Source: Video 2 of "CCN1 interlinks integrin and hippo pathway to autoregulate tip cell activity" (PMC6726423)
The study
The authors use zebrafish embryos, mice and cultured human endothelial cells to ask what CCN1 does in blood vessel sprouting and which signalling pathways are involved.

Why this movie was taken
It accompanies the wound migration assay. A confluent endothelial layer is wounded and filmed in transmitted light, with no fluorescent marker. The methods describe EA.hy926 cells starved in 1% FBS for 12 h, treated with mitomycin C for 1 h, scratched with a pipette tip, then given CCN1 (10 ng/mL), VEGF (10 ng/mL) or vehicle; the figure legend says HUVECs. Videos 1 and 2 share one caption, so which treatment this file shows is not stated. Single panel; the printed clock runs from day 0, 0:00 to day 1, 0:00 (24 h). Scale bar 300 µm. The lighter central band keeps the same outline in the first and last frames, so it is probably an overlay marking the initial wound (not explained in the paper).

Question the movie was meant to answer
How do the cells at the wound edges behave over time, and does the open area change under this condition?

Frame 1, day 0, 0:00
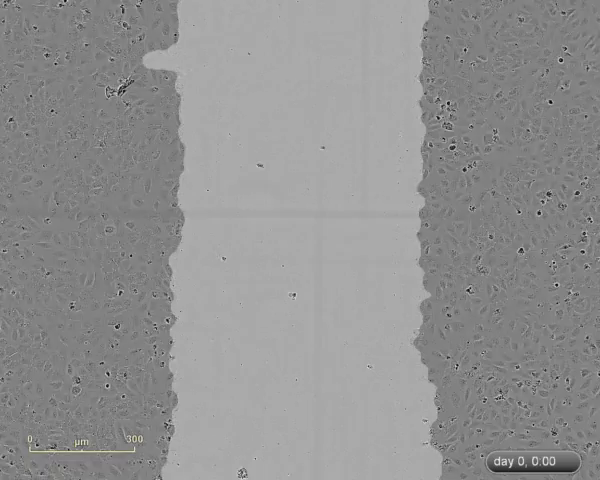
A confluent endothelial monolayer, the cell type that lines blood vessels, has just lost a strip of cells and now has two free edges. In an intact sheet, VE-cadherin junctions and crowding hold each cell in place. Work in other endothelial wounds shows that cells losing neighbours on one side activate Rac, push out lamellipodia, form new integrin adhesions and pull the rows behind them through their junctions. CCN1 is a secreted matrix-associated protein that binds integrins such as αvβ3, so it could promote this migration directly or through other pathways, while VEGF acts through VEGFR2. The experiment asks whether the edges advance under one of these conditions, which is not identified here. Mitomycin C blocks division, so closure should come mostly from migration and spreading, and low serum limits the background drive to move.

At time zero the cells have not visibly responded. Both sheets are densely packed with polygonal to spindle-shaped cells, and their scalloped margins follow the wound boundary about 700 µm apart, with one notch where extra cells were probably torn away. The gap holds only a few scattered particles, probably debris or detached cells. Small dark, refractile bodies in the sheets are probably rounded or dying cells, perhaps stressed by starvation and mitomycin.

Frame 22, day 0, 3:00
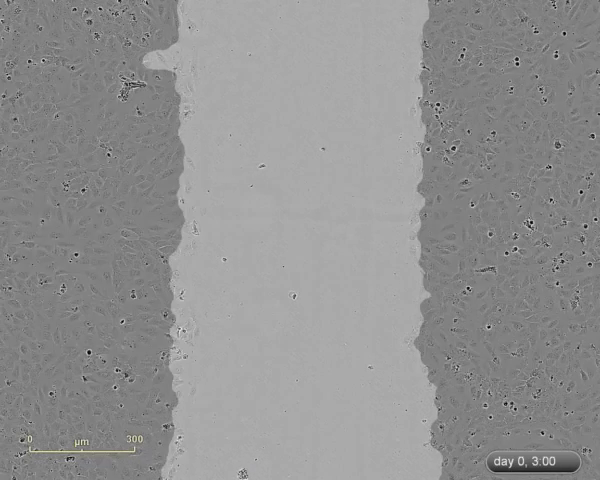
The cells at both margins have begun to migrate into the wound, the left sheet further than the right. The response starts slowly. At 1 h edge cells show little more than a thin fringe, probably lamellipodia spreading onto bare substrate. By 2 h cell bodies cross the original border, and by 3 h elongated cells lie roughly 40-50 µm beyond it on the left, but about half that on the right. Cells have also entered the notch. Because cells now sit inside the lighter band while its outline stays fixed, it does mark the initial wound.

The lag probably covers polarisation and new integrin adhesion. Most advancing cells stay close to the sheet, which suggests collective movement. The debris clump on the left sheet shifts about 30 µm toward the wound while particles in the gap stay put, so cells beneath may be carrying it, though it also changes shape. Untreated cells could start this way too, so the treatment cannot be inferred.

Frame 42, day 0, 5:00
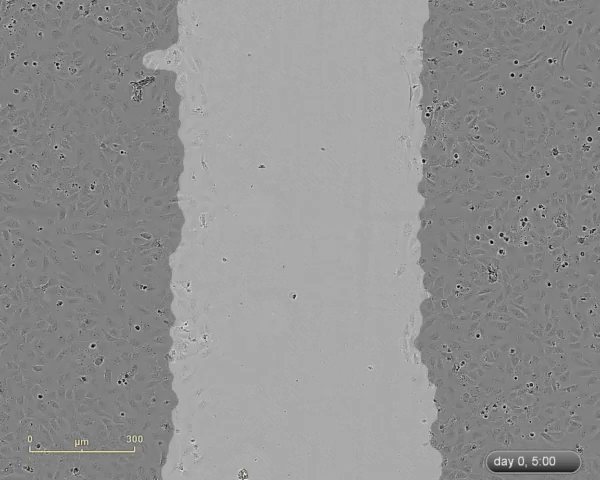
Both endothelial sheets keep advancing, and the movement is not limited to the first row. On the left, identifiable leading cells move about 25-30 µm in two hours, so the front lies roughly 60-85 µm past the original border. The right margin still trails, with cells mostly 25-50 µm into the wound, leaving a gap of about 600 µm. Cells now also occupy the notch and its mouth.

Several debris clusters on the left sheet, including some far behind the edge, drift roughly 25-70 µm toward the wound while particles on the bare substrate stay fixed. This strengthens the idea that following cells carry them and move with the front, probably coupled through VE-cadherin junctions and by relief of crowding. Some border cells, especially on the right, are stretched along the margin, perhaps held by lateral neighbours or not yet polarised into the gap. The left-right difference within one well probably reflects local conditions, and the treatment remains unidentifiable.

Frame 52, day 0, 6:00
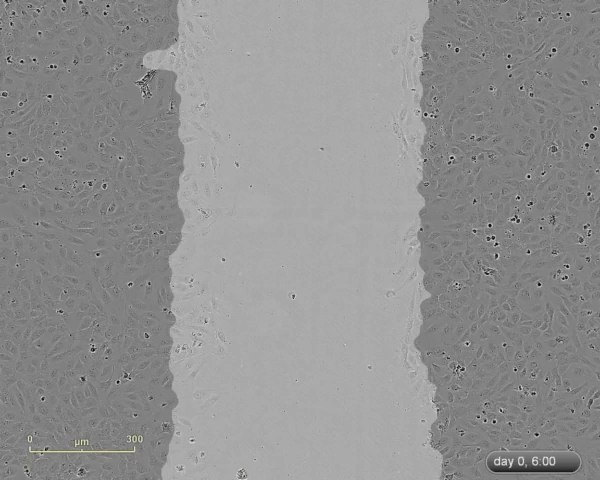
The endothelial sheets keep closing the wound, and the lagging right side is now clearly moving too. Its leading cells lie roughly 50-90 µm past the original border, while those on the left reach about 80-140 µm, furthest along the lower margin, leaving a gap of about 550 µm. Many left leaders now point into the gap, as expected if Rac-driven protrusion is concentrated at their free side. Several right-hand cells still stretch along the margin even as they advance, so orientation and forward movement are only loosely linked.

Debris near the left edge, including the large clump, moves another 15-25 µm toward the wound, and a cluster deep in the right sheet about 20 µm, so following cells advance on both sides. One particle in the open gap also shifted about 70 µm leftward, so not all gap particles are fixed; it was probably loosely attached. Flat, nucleated cells now line the notch. New positions appear only hourly, so individual protrusions cannot be followed.

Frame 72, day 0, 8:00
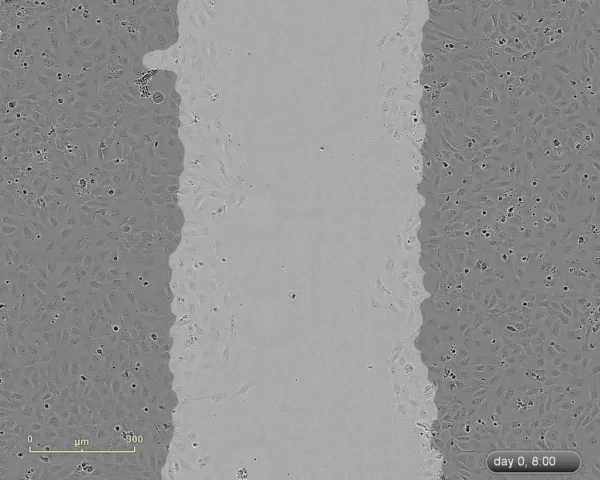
The endothelial front keeps migrating inward, and at least two cells are dividing despite mitomycin C. Just behind the left edge, a rounded cell about 30 µm across has a dark bar across its middle, almost certainly chromosomes aligned at metaphase. An hour earlier, an oval refractile cell in the right sheet held two parallel dark bars, probably separating chromosomes in anaphase; by 8:00 it is gone. Such cells may have been in G2 when treated, past the replication step that mitomycin mainly blocks, or the block may be incomplete. A few mitoses add little, so migration and spreading should still dominate closure.

Left leaders now lie roughly 150-200 µm past the original border, and most right leaders roughly 75-130 µm, leaving about 450-500 µm, although part of the right margin has barely crossed. At the lower left, at least two nucleated cells move out in single file. The first advances about 45 µm in an hour, and thin processes link it through the second cell back toward the sheet, so contact probably holds the file together.

The large debris clump has barely moved since 6:00 while the front beyond it advanced, so it is not a reliable tracer of following cells, and the earlier inference from debris needs caution.

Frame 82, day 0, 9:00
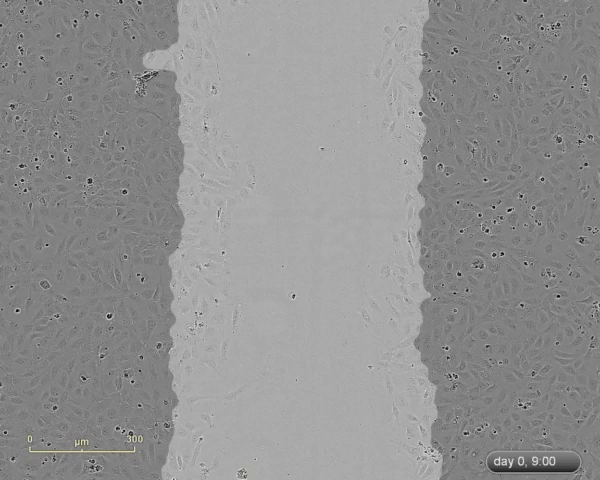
The metaphase cell behind the left edge has probably finished dividing. Its rounded outline and chromosome bar are gone, and two flat nucleated cells about 25 µm apart now lie close together on an axis roughly across the former bar, as expected for daughters. An hour is long enough for a cell to separate its chromosomes, divide and respread, but none of those steps was captured, so slippage out of mitosis beside a neighbour remains possible.

Migration continues on both sides. Most left leaders reach about 200-230 µm past the original border, and right-hand leaders about 120-165 µm, leaving roughly 400-450 µm open along much of the wound. At the lower left, the first cell of the file has flattened into a thin, broad front about 280-300 µm past the border, while the second cell, still linked to it, follows about 100 µm behind. The gap ahead of this file is only about 300 µm. More right-hand cells now slant into the gap, suggesting that this lagging edge is polarising. A cell with a clear nucleus occupies the notch.

The large debris clump has shifted slightly away from the wound, further evidence that it does not track the sheet.

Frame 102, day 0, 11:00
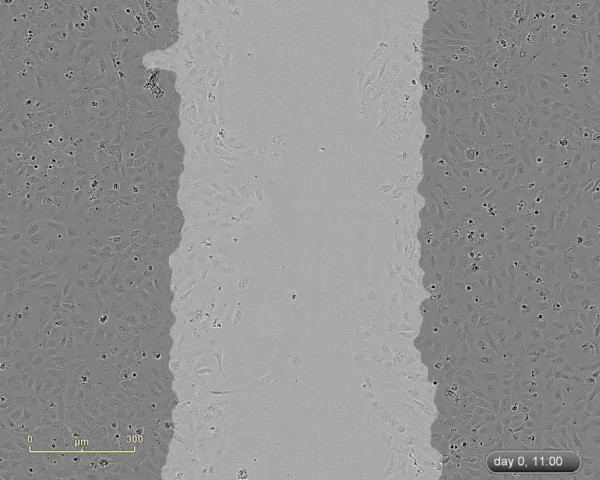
The endothelial fronts are still closing the wound, but leaders now outpace their followers and the edge becomes more ragged. On the left, the furthest cells of the upper and middle edge lie roughly 260-280 µm past the original border. Right-hand leaders gain less, reaching about 165-185 µm, so roughly 350-400 µm stays open along much of the gap and about 170-220 µm where the furthest cells face each other.

The lower-left file is now clearly three nucleated cells in line. At 10:00 thin processes join all three. By 11:00 the first has advanced about 60 µm more, to roughly 350 µm past the border, and lies as a flat, separate-looking cell, although a thin connection could escape transmitted light. The second follows by about 60 µm, while the third is a thick spindle whose long process still reaches it. In cultured human endothelium, leaders contract at the rear and pull followers through VE-cadherin junctions [PMC8110786], which would suit such a file; no junction is labelled here.

The large debris clump pivoted and shifted about 25 µm toward the wound, and smaller debris on the left moved similarly or less. Following cells may be carrying some of it, but the clump's reversals still make it a poor tracer.

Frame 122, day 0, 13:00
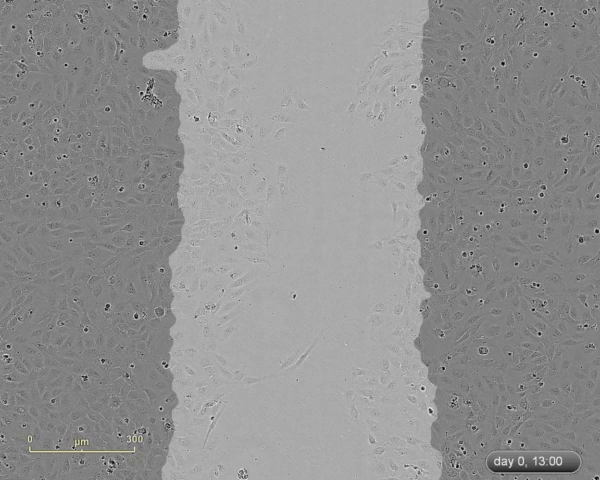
The endothelial sheets keep closing the wound, with followers filling the space behind the leaders. On the left, nucleated cells now form a populated zone roughly 200-250 µm past the original border, and other leaders reach about 280-350 µm. Right-hand leaders advance less, to about 170-220 µm, so closure remains asymmetric. The gap is about 250-300 µm along much of the wound, narrower where leaders face each other and wider at its lower end.

The lower-left file keeps moving as linked cells. Its first nucleus gains only about 20-25 µm in two hours, to roughly 380 µm past the border, although a thin process reaches further ahead. The second and third advance about 70-80 µm, so the file closes up and the first two cells come to lie side by side. The leader therefore slows while its followers continue; a long unbroken outline here reflects several cells, not one stretched leader.

In the right sheet a rounded, bright-edged cell stands out at 13:00 with dark material at opposite sides. It may be in mitosis, but no distinct chromosome plates can be resolved.

The debris clump slides about 35 µm along the margin, not into the wound, so it still does not report sheet advance.

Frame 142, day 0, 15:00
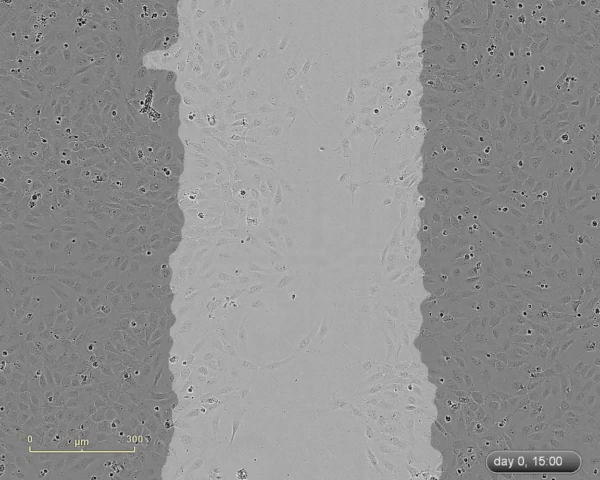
The endothelial sheets keep closing the wound, and the lagging right edge now contributes leaders of its own. Several right-hand cells lie about 200-270 µm past the original border, some as isolated-looking spindle or branched cells ahead of the sheet, the furthest in the lower wound. Left leaders reach about 300-370 µm, with followers filling in behind them. The gap is roughly 200-250 µm along much of the wound, 110-170 µm where leaders face each other and above 300 µm at the lower end. No cells from opposite sides visibly touch yet.

In the lower-left file, the first nucleus gains almost nothing by 14:00, when the first two cells lie side by side as thick, bright-edged spindles and a thin process joins them to the third. By 15:00 both have flattened and lie one behind the other again, the first about 45 µm further on, at roughly 430 µm past the border, with further nucleated cells spaced along the same arc behind. Contraction followed by respreading could explain this pause and step. The cells stay in line throughout, so followers probably use the path or the contacts that the leaders provide.

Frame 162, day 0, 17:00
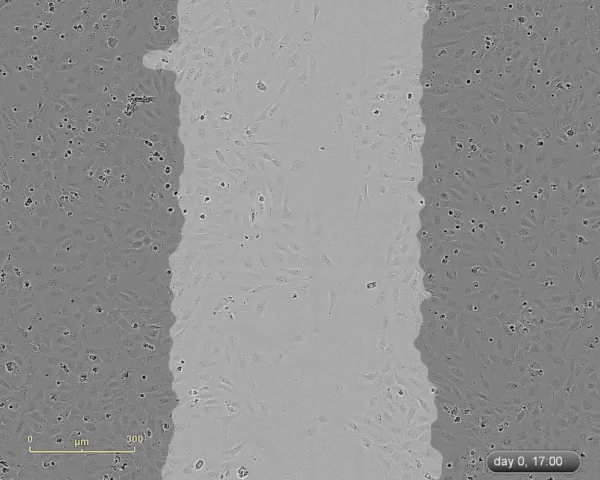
The left endothelial sheet drives closure in the middle of the wound. Its elongated cells surge from roughly 310 to 400 µm past the original border by 16:00, then about 440 µm by 17:00, leaving about 200 µm there. In the lower wound the right sheet contributes more: a pair of its cells advances about 85 µm in two hours, to roughly 360 µm past the right border, narrowing part of that gap to about 150 µm. No contact between opposing cells is clear.

Other movement is less directed. The front cell of the lower-left file shifts about 90 µm, mostly along the wound, and right-hand spindle cells in the middle lie parallel to the margin with little net gain. With fewer neighbours, such cells may lose some directional bias.

Several cells round up for a single hourly frame. At 16:00 one beside the notch holds a short dark bar, probably a metaphase plate, and is gone by 17:00. At 17:00 others stand inside the wound, one of them in the remaining gap; mitotic entry or loss of adhesion would both fit, as chromosomes are not clear.

Small dark bodies become more numerous in the left sheet, probably dying cells or their fragments. The debris clump rotates and shifts away from the wound.

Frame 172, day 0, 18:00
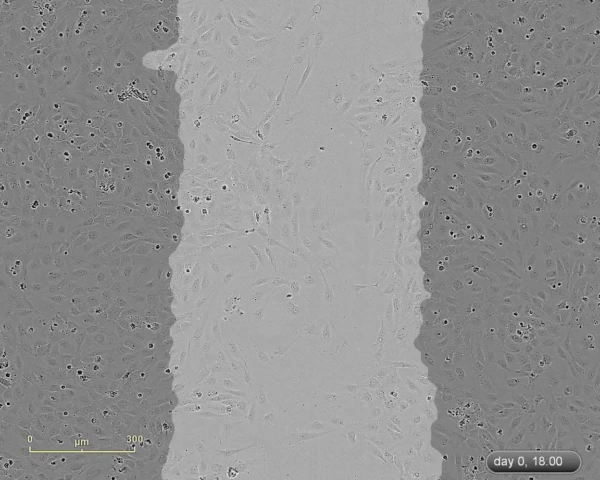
The rounded endothelial cell seen in the open gap has lost its refractile shape, and a thin spindle cell with processes toward both margins now lies near the same place. It has most likely reattached and spread, which argues against irreversible detachment. The other rounded cell, ahead of the left sheet, is gone too. Large rounded cells also disappear from the left sheet near the notch and from the lower wound. Brief mitotic rounding would fit an hour or less, but no chromosome bars or certain daughter pairs are visible, so transient loss of adhesion or detachment remains possible.

The furthest left cells gain only a little this hour, yet the wound keeps filling because more cells enter the central strip. Cell-free stretches between the fronts shrink from about 165 to about 110 µm on average. Middle left leaders lie about 430-460 µm past the original border, while in the upper wound spindle cells form a strand reaching about 380 µm, slanting along the margin. In the lower wound a long right-hand spindle reaches about 400 µm past its own border. Isolated opposing cells are roughly 100 µm apart in places, but no bridge is clear. The debris clump rotates and slides mainly along the margin.

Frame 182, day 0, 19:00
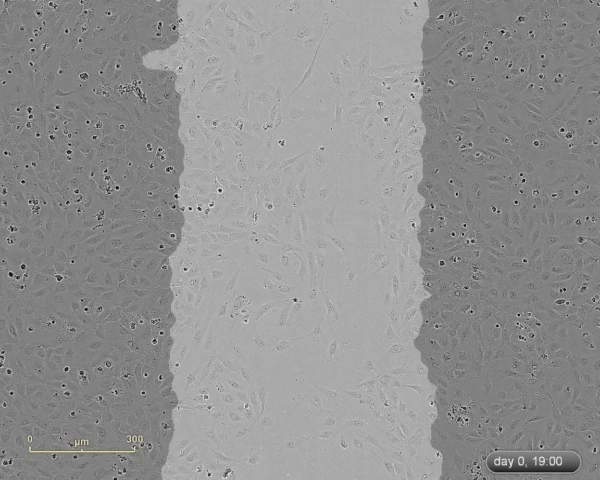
The endothelial wound keeps filling although the furthest left cells gain little. Middle left leaders stay roughly 420-460 µm past the original border, but more cells spread into the strip ahead of both sheets, and the typical cell-free stretch falls from about 110 to about 90 µm. Right-hand cells are part of this: several now lie about 230-260 µm past their border in the upper wound, and one in the lower wound reaches about 420 µm. No bridge between opposing cells is clear.

In the upper wound, a thin spindle cell, probably with a second cell at its tip, now spans about 210-225 µm. Its forward end has moved tens of micrometres, partly into the gap but also along the margin, and its rear end has followed, so the tip is about 400 µm past the border. It migrates, but converts little of that movement into closure.

Behind the left edge, flat followers remain spread, and many are elongated obliquely toward the gap, consistent with continued polarity deep in the sheet. Near the notch, a granular rounded body about 25-30 µm across is newly prominent, probably a dying, blebbing cell or gathered debris, and small dark bodies continue to accumulate in the left sheet. The debris clump rearranges in place, so it says nothing about sheet advance.

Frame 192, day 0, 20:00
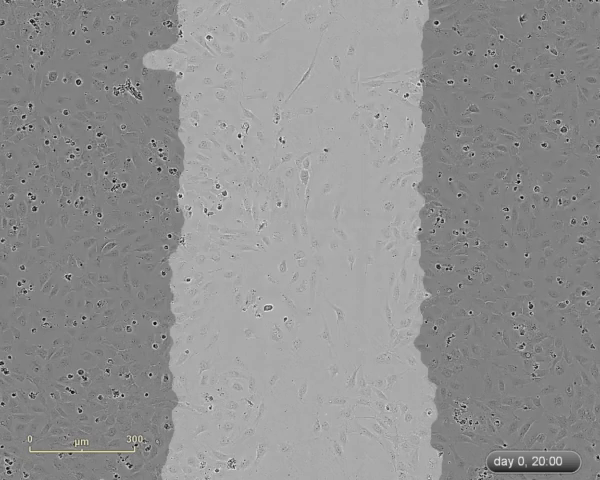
The endothelial fronts make small, uneven gains this hour, and cells from the two sides come close together. In the middle stretch the nearest opposing cells are now about 35-70 µm apart, similar to the spacing of neighbours inside the populated zone, and in the lower wound left- and right-hand cells approach to about 50-80 µm. A left-hand leader, probably one cell, lies roughly 460-470 µm past the original border. No bridge is clear, but thin contacts would be hard to see here. The long upper spindle cell barely shifts, so a stretched shape alone does not mean fast migration.

Within the left-hand population inside the wound, a refractile oblong cell about 20-25 µm across now lies where a flat nucleated cell was. This could be mitotic entry despite mitomycin or loss of adhesion; no chromosome bar is visible. Another cell, in the left sheet, has thickened into a bright-edged lens, and a spindle cell near the front also stands out more, suggesting contraction while still attached.

The granular body near the notch persists without respreading, which favours a dying cell or debris. The large clump compacts and shifts about 10-15 µm away from the wound.

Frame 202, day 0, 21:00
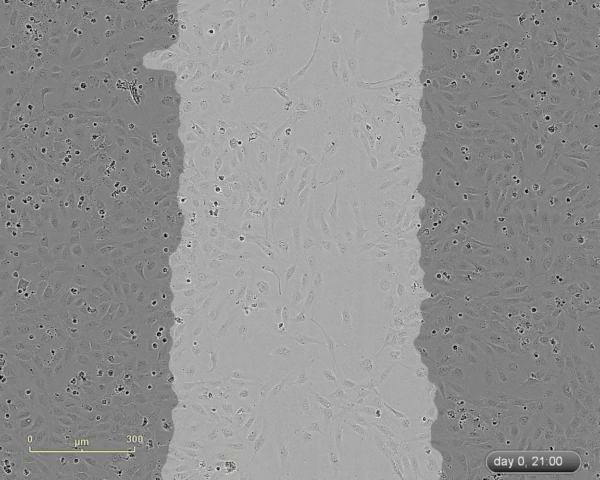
The two endothelial populations now meet. In the wound's middle stretch, nucleated cells lie one after another from the left zone to the right one, about 45-70 µm apart, the spacing seen within either zone, so separate fronts can no longer be drawn there. In the lower-middle wound, an elongated cell trails a thin curved process whose end reaches cells next to the right-hand group, and the lower wound, once the widest gap, is populated from side to side. Whether these neighbours have formed junctions cannot be told in transmitted light. Sharper focus makes thin cells easier to see, but the nuclei in the former gap show that cells have entered it.

The contracted cells of the last hour mostly spread again. The refractile oblong cell inside the wound is gone, with flat cells and granular fragments nearby but no certain daughter pair, so division, respreading and detachment all remain possible. The lens-shaped cell in the left sheet has lost its bright rim and looks flatter, supporting reversible contraction with adhesion retained.

The long upper spindle's body moves forward while its thin leading process stays stretched to the cell ahead, so together they span about 250 µm. Flat nucleated cells are distinct in the notch. The debris clump merely pivots.

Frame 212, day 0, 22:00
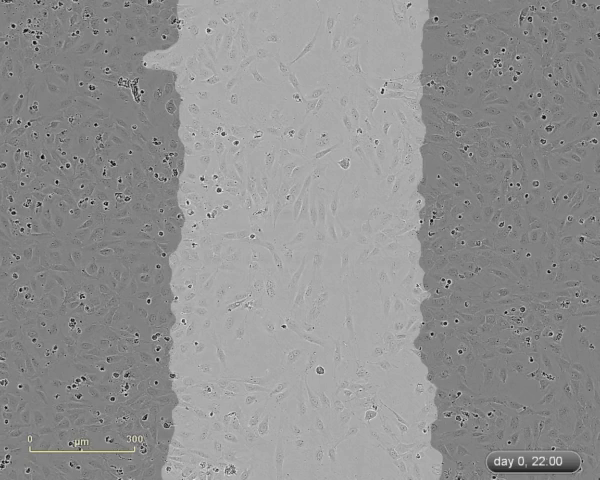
With cells from both sides now intermingled, the endothelium fills the remaining spaces while several cells round up or contract. Typical cell-free stretches across the wound are down to about 70 µm, close to the spacing between neighbours, although patches of 100 µm or more stay bare.

Refractile rounded cells about 20-30 µm across stand in the upper gap and at two places low in the wound. Mitotic entry despite mitomycin or loss of adhesion would both fit, as no clear chromosome bar is visible. A flat cell near the left margin below the notch has become a bright-edged oval, and a thin, bright-edged spindle now lies beside the granular fragments inside the wound, both consistent with contraction while still attached.

In the upper wound, right-hand cells pull back a long process by roughly 50 µm, so protrusion is reversible there. The long upper spindle has shortened to about 155 µm, its link to the cell ahead no longer clear, and a shorter spindle now lies end to end behind it, so this strand too is a file of cells. The debris clump hardly moves.

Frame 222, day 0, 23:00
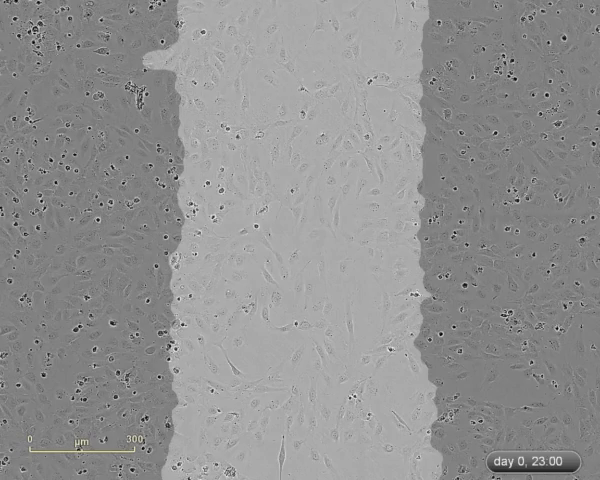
The endothelial cells that rounded up or contracted last hour have mostly lost those shapes, while others contract elsewhere, so the newly populated wound keeps remodelling. Where the refractile cell stood in the upper gap, two flat nucleated cells about 25-30 µm apart now lie side by side with a bright boundary between them. They are probably daughters, which would make that rounding a completed division, although the division itself fell between images and a second cell could have moved in. The round cells low in the wound are gone too, with flat or elongated cells nearby but no certain pair. The bright-edged oval below the notch no longer stands out among flat cells, and the spindle beside the granular fragments has also lost its bright rim, fitting reversible contraction.

A tapered, bright-edged cell is newly prominent left of the notch, and narrow spindles stand out in the lower wound, probably contracting or releasing rear adhesions while still attached. At the left border, a flat cell's site now holds a granular cluster, possibly blebbing or gathered debris. Cells of the two sides remain intermingled across the wound, at lower density than in the sheets, and no separate fronts are left to follow. The large debris clump shifts about 15-20 µm toward the wound.

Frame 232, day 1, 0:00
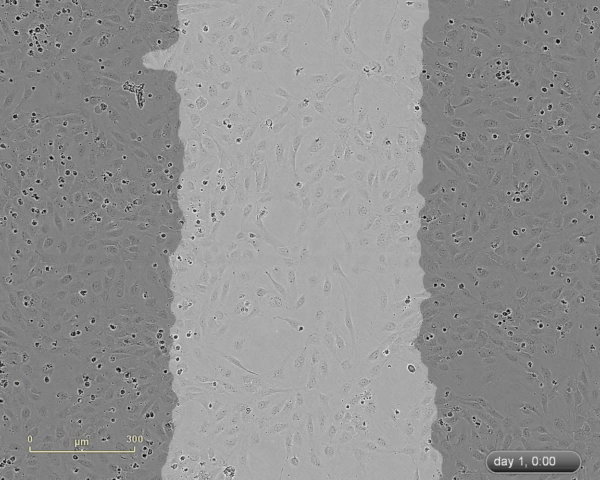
By 24 h the endothelial cells have populated most of the wound, roughly 80% of its area, and cells from the two sides are intermingled, but they have not rebuilt a uniform, dense sheet. Cells are spaced more widely than in the original monolayer, and bare patches up to about 100 µm across persist, some behind the former left front and some near the right border.

In this last hour the tapered cell left of the notch and two conspicuous lower spindles lose their contracted forms, while another spindle, probably the lower-left one, shifts roughly 20-35 µm into the wound and tilts across it. The granular cluster at the left border has dispersed, leaving small particles, so cell loss or respreading are both possible. A bright-edged oval about 25 µm across appears inside the lower right border, either contracting or rounding for mitosis.

The open area therefore shrank throughout the day, mainly by left-biased migration with the right sheet supplying much of the lower wound. Cover grew by about 3% of the wound per hour up to 17:00 and only slightly less afterwards, when the fronts ran out of gap. Small dark bodies, probably dying cells and fragments, have roughly tripled in the left sheet. With neither treatment nor control identified, none of this can be assigned to CCN1 or VEGF.

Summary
Losing neighbours gave these endothelial cells a free edge, and they migrated into the wound until the two sides met. In other endothelial wounds, Rac-driven lamellipodia, integrin adhesion and VE-cadherin coupling do this work; none is measured here. At 0:00 two dense sheets faced each other across about 700 µm of bare substrate. Thin fringes appeared at 1 h, and cell bodies crossed the border by 2 h. Both edges then advanced, the left faster: at 8:00 leaders lay about 150-200 µm past the left border and 75-130 µm past the right. Followers filled in behind, and some cells left the sheet in single file. Middle left leaders reached about 440 µm by 17:00, while right-hand cells supplied much of the lower wound. Cells then filled the central strip, and by about 21:00 the two populations intermingled. At day 1, 0:00 they covered roughly 80% of the wound, at lower density than the sheets and with bare patches up to about 100 µm. Individual cells contracted, rounded and respread throughout the late hours.

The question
The movie answers the descriptive question, and the treatment question not at all. Edge cells polarise, migrate inward and are followed by cells behind them, so the open area shrinks strongly under this condition. Covered area rises from near zero to about a third at 8:00, about 60% at 15:00, 65% at 17:00 and 80% at 24 h, with only slight slowing once the fronts begin to meet. Closure is left-biased and not complete as a dense sheet; junctions between the two sides cannot be seen. The companion movie (Video 1) covers only about half of a somewhat wider wound (about 800 µm) in the same 24 h, and about 200 µm typically stays open. This is one field each, its right sheet was patchy from the start, and neither treatment is stated, so the difference cannot be assigned to CCN1 or VEGF, or to a pathway.

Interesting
1. Small dark bodies roughly triple in the left sheet, mostly after 16:00, and accumulate inside the wound; the right sheet rises only modestly and late. Starvation and mitomycin may be killing cells, though debris may contribute. The left increase is clear; death is probable. They also increase on the left of the companion movie, so this is not special to one condition. Test with caspase-3/7 and membrane-integrity dyes, with and without mitomycin.

2. Some cells divide despite mitomycin. A metaphase bar stands behind the left edge at 8:00, two parallel bars in a right-sheet cell at 7:00, probably anaphase, and a probable metaphase near the notch at 16:00. Likely daughter pairs follow at 9:00 and 23:00. I am confident of the first metaphase, less so of completed division. The cells may have been past S phase when treated, or the block may be incomplete. Test with H2B imaging and EdU given before and after treatment.

3. At the lower left, three or four cells advance in line, linked by thin processes; when the first slows, the others close up, then it steps on. Followers may be pulled through junctions or may use a path laid down by the leader; both are guesses. Labelled VE-cadherin and nuclei, with junction blocking, would help separate them.

